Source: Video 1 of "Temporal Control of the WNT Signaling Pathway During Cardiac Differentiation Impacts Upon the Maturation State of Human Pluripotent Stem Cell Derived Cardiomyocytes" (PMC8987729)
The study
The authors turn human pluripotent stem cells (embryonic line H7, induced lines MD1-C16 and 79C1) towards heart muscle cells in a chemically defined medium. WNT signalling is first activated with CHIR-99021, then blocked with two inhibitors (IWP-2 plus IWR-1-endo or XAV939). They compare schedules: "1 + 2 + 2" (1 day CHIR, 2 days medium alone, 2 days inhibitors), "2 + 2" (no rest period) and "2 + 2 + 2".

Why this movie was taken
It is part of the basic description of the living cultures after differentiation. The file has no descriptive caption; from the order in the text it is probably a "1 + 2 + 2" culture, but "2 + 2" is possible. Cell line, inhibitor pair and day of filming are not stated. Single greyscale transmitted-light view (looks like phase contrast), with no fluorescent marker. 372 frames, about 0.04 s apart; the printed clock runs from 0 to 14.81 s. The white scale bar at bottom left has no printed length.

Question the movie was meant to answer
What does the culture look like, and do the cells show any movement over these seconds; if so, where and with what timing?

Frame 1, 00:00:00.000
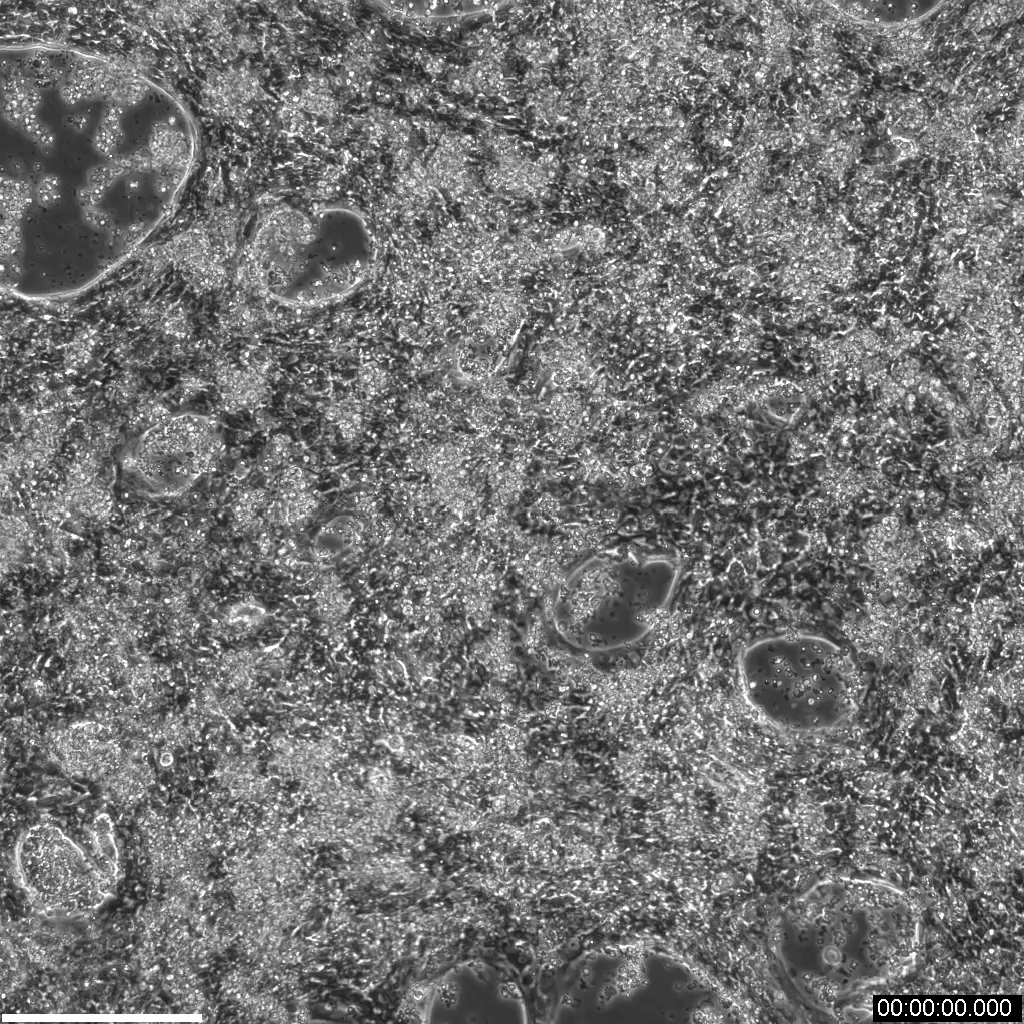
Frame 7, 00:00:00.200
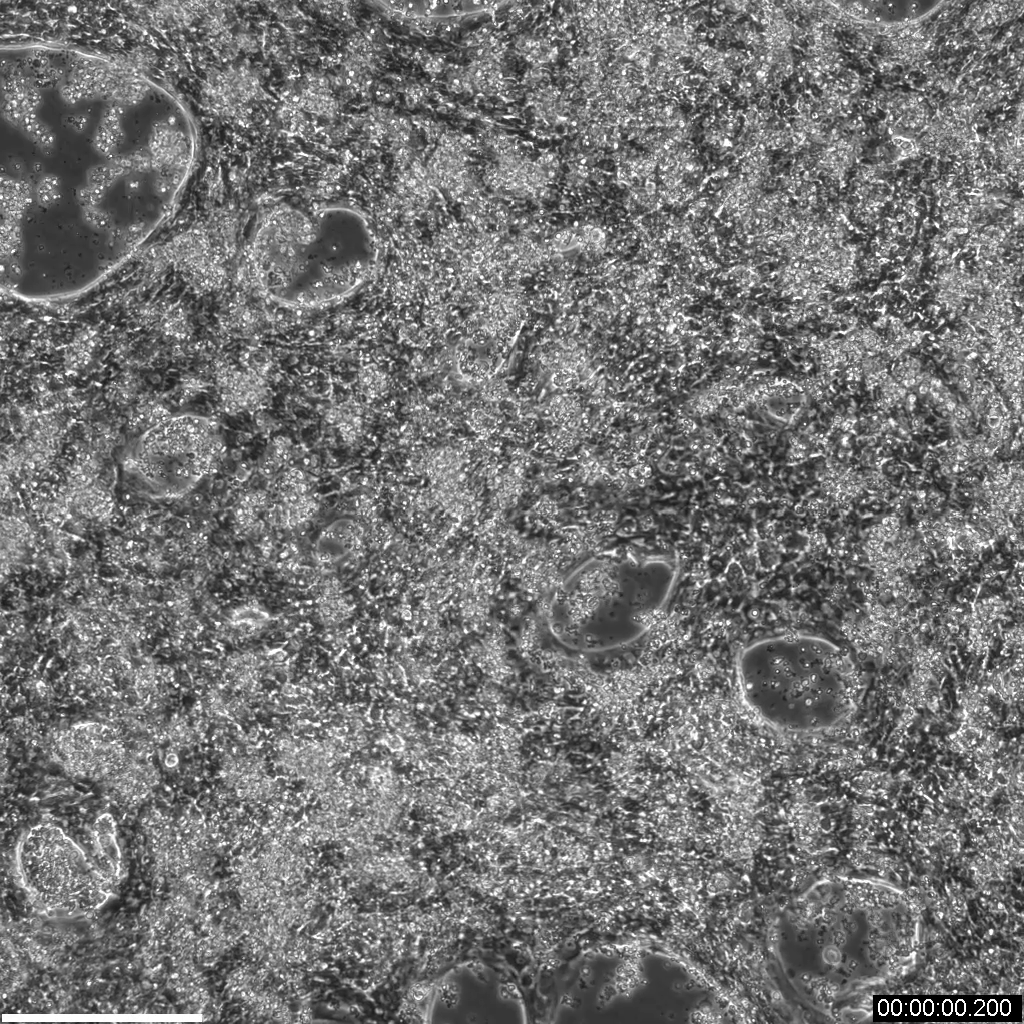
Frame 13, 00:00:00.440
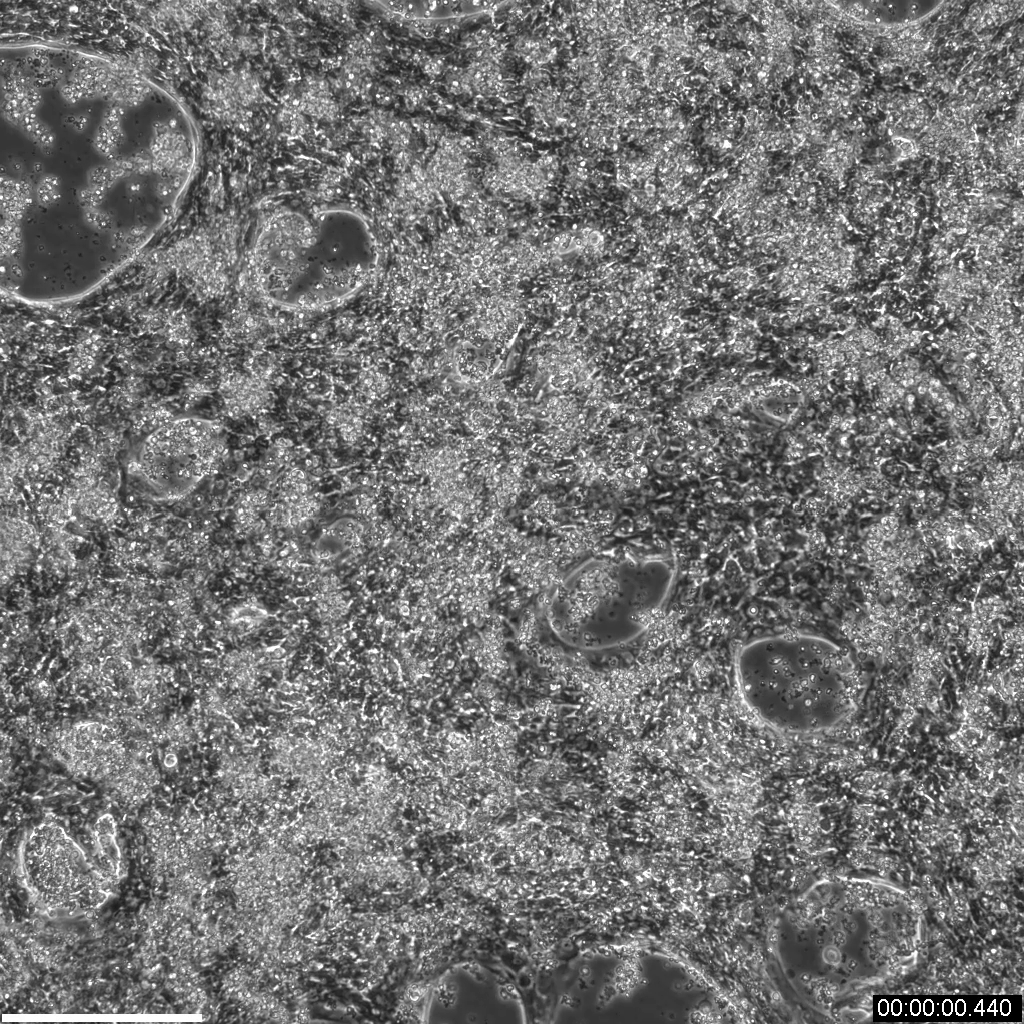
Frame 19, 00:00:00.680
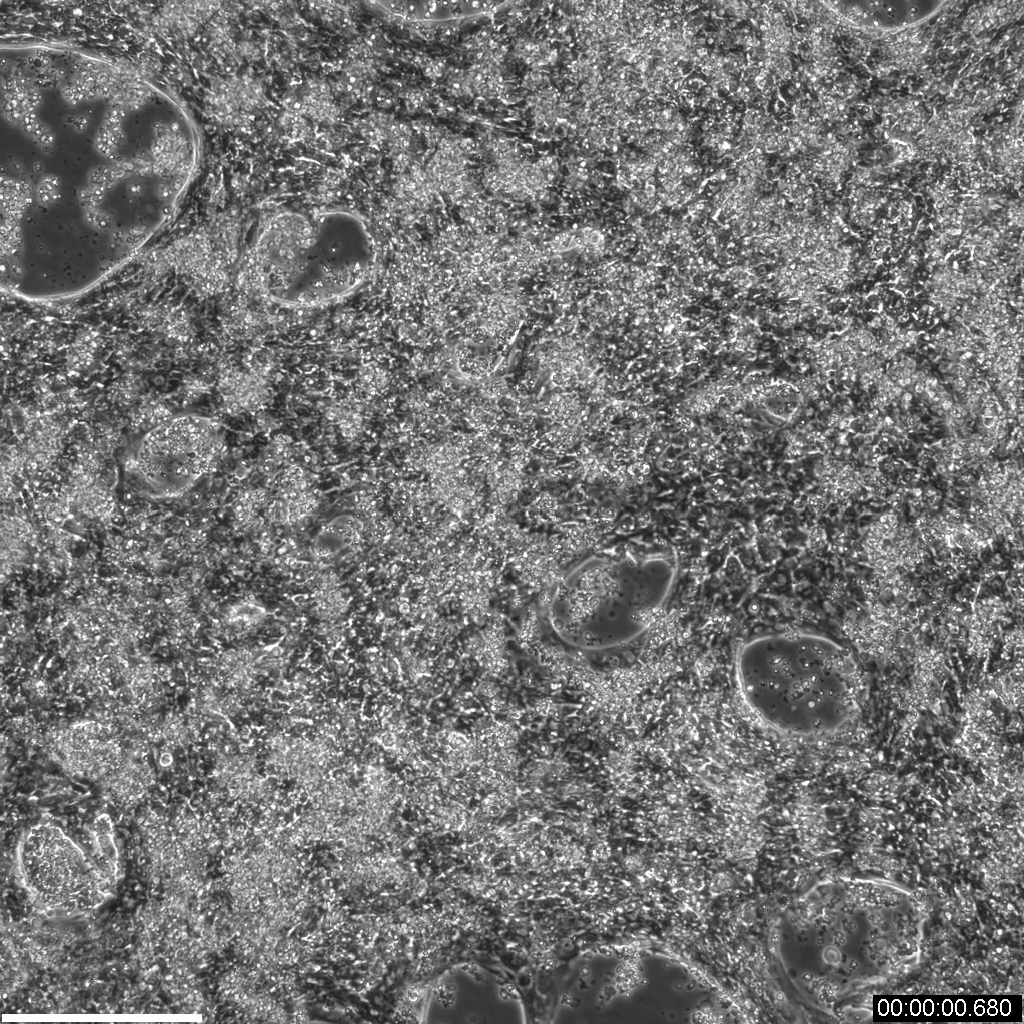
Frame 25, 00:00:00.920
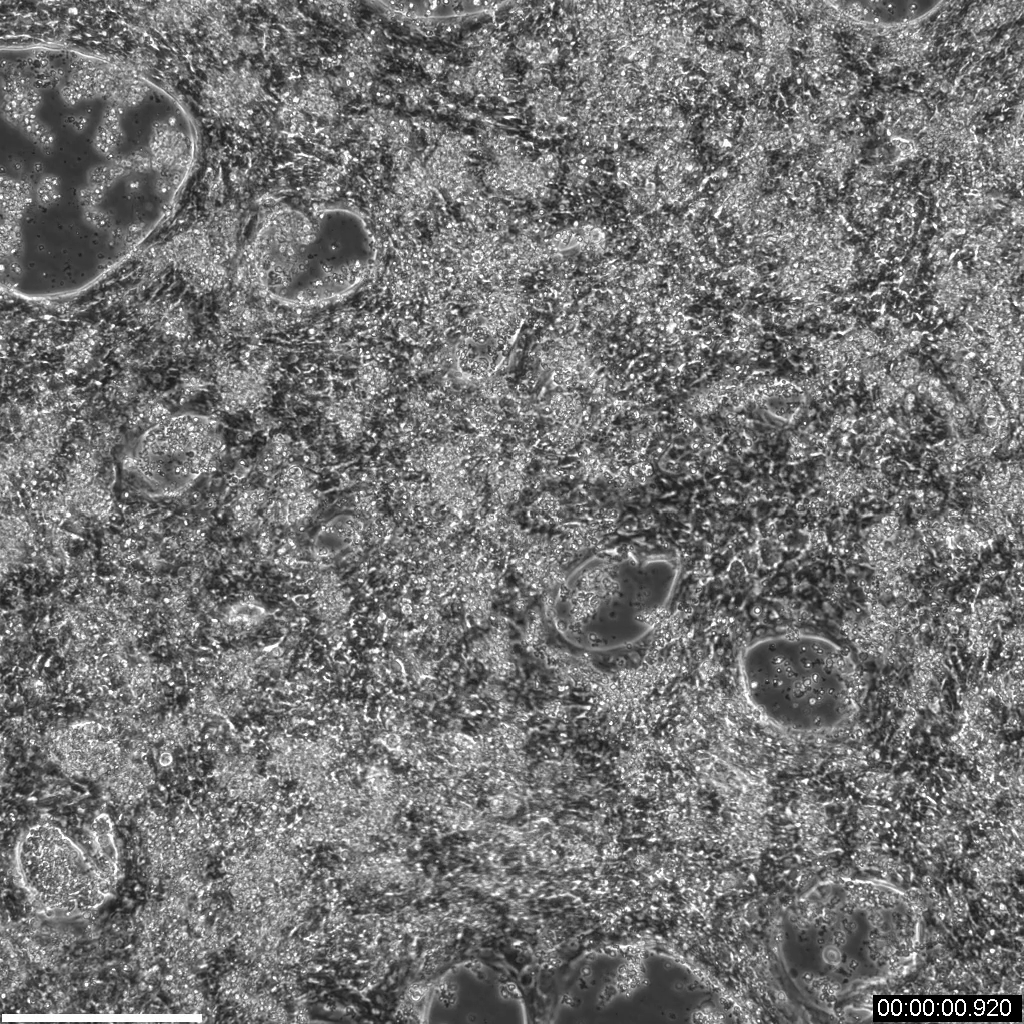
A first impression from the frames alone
Contraction circulates through the sheet with no whole-sheet rest. Seen: in the first turn the regions shorten in clockwise order, and the last region to shorten leads straight into the first (frames 1-25). The kymograph beside the oval gap repeats with a period of about 0.98 s through the movie. Established: cardiac sheets can sustain circulating excitation, and human stem-cell-derived layers can host rotors. Inference: this culture is probably in spontaneous re-entry, not beating from a local pacemaker. The background describes only living cultures and does not mention rotation. A beating score or visual rate would count this state as normal beating.

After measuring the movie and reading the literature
Beating wave circles a gap in heart-cell sheet
In the one field filmed of this sheet of human stem-cell-derived heart muscle, the contraction turns clockwise around a small gap and an adjoining line where it seems to be blocked, once every 0.98 seconds in all 15 cycles, though whether the electrical signal itself circulates was not tested.

What could not be tested comes first. Nothing here records voltage or calcium, the whole well was not filmed, and no stimulus was given. Self-sustaining re-entry is therefore an inference, from one field of one culture.

A heart-cell sheet usually beats as a wave that leaves a pacemaker, crosses the tissue and dies out. The first reader thought that in this culture the wave goes round instead. For contraction, that is right. The same motion repeats every 0.98 s with no stage drift. Local phase turns through a full circle round one point at the upper-right rim of the oval gap in 15 of 15 cycles, by flow speed, and in the whole-movie average by raw frame differences. The stricter test uses shortening itself: along one loop inside the picture, raw peak-shortening times wind once in 15 of 15 cycles, with no step above 0.14 s, and in 0 of 17 cycles at the same positions in Video 2, which is a plain right-to-left sweep. Between the gap and the upper right, timing jumps by about half a second across a line, as conduction block would give.

Several results cut against the reader's account. The last region does not simply hand over to the first: another front enters at the lower right edge at 0.60-0.66 s, no later than the returning one, from a source outside the view. Shortening is weak where the returning front turns. Strain phase alone shows two extra singularities near the edges. 'No whole-sheet rest' holds for mean speed (71% floor against 34%), but hardly for the fraction of blocks moving (0.44 against 0.39), and each place rests in turn. Rate is no guide, as Video 2 beats faster.

A further test separates the two fronts. Past the tip of the block line the returning front runs down, bends and then runs left underneath it; the incoming front runs left and up, and meets it lower down. The visible circuit is thus closed by the returning front. I put re-entry involving this field at about 75%. An outside pacemaker whose wave bends round the block, or entrains a circuit, keeps about 20%.

The source paper cites the movies only for spontaneous beating and net-like form; its calcium figure has no spatial map, and the other figures and supplements opened show no motion analysis. The nearest paper opened, PMC4452796, reports spontaneous re-entry in rat monolayers and used phase-contrast rate above 3 Hz as its sign; human stem-cell rotors are also published. What is left is a new case of a known kind: a slow rotation in a human culture that a rate count would score as normal beating.

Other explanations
1. Pacemaker beyond the lower-right edge whose wave is blocked at the gap line, bends clockwise round the far end and dies on meeting its successor. For: a front does enter at the lower right at 0.60-0.66 s; fixed locking in 14/14 cycles is also what a driver gives; these cultures beat spontaneously; a meeting of fronts needs no exact match of times. Against: the returning front passes the block tip and turns under it before the incoming front gets there. A driver slightly faster than the circuit, entraining it, would look the same. About 20%. Not excluded.
2. Larger circuit outside the view with the visible turn as one arm: still re-entry, included in the 75%.
3. Passive pulling or flow artefact. Against: winding is in shortening and raw frame differences; Video 2 gives 0/17. For: weak shortening at the corner. About 3%.
4. Splice, loop or stage drift: one duplicate frame, 0 px shift. Under 1%.
5. Unlinked local pacemakers: continuous timing and constant locking speak against. About 1%.

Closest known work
NEAREST: PMC4452796 (passages read): neonatal rat monolayers; mapped spontaneous re-entry round a core, and phase-contrast video in which >3 Hz was taken as re-entry. Same: spontaneous, plain phase-contrast beating video. Left as new: a human stem-cell culture, the rotation read from the phase-contrast motion itself, and a rate near 1 Hz that their criterion would miss.
PMC5509676 (passages read): human embryonic stem-cell atrial sheets; stable rotors anchored at a slow zone, induced by rapid pacing, cycle 312 ms, optical mapping. Differs: induced, faster, re-plated.
PMC9239678 (passages read): patient iPSC monolayers; ectopic beats leading to block and a rotor with 500 ms interval, and inducible rotors. Differs: disease lines, voltage dye.
PMC7070090 (passages read): hiPSC rings with spontaneously originating re-entrant waves up to 4 Hz. Differs: purpose-made rings, calcium imaging.
PMC10604593 (passages read): review; rotating waves pin to small obstacles.
PMC7210299 (passages read): uncoupled iPSC layers, block and possible re-entry.
PMC9299844 (passages read): multiphasic contraction on rigid plates; no rotation in the passages.
PMC7511828 and PMC5339708: searched for rotation terms, no match.

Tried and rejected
Areal-strain Fourier phase over the whole field was noisy near edges, with two extra singularities and one +1 control ring, so peak-shortening times were used. The fraction of blocks moving did not separate the movies, so 'no whole-sheet rest' rests on mean speed only. Cycle jitter (about 10 ms, against 40 ms frames) was too small to say which front leads. Local directions at two sites, (800,640) and (896,608), were flat or undefined. Wave speed was about 1,400 px/s median, but the bar has no printed length, so no cm/s is claimed. I dropped my earlier claim that the culture was never re-plated: the movie is not labelled. Searches for dye-free spiral imaging and motion-video re-entry gave no closer paper; the search covers titles and abstracts only.

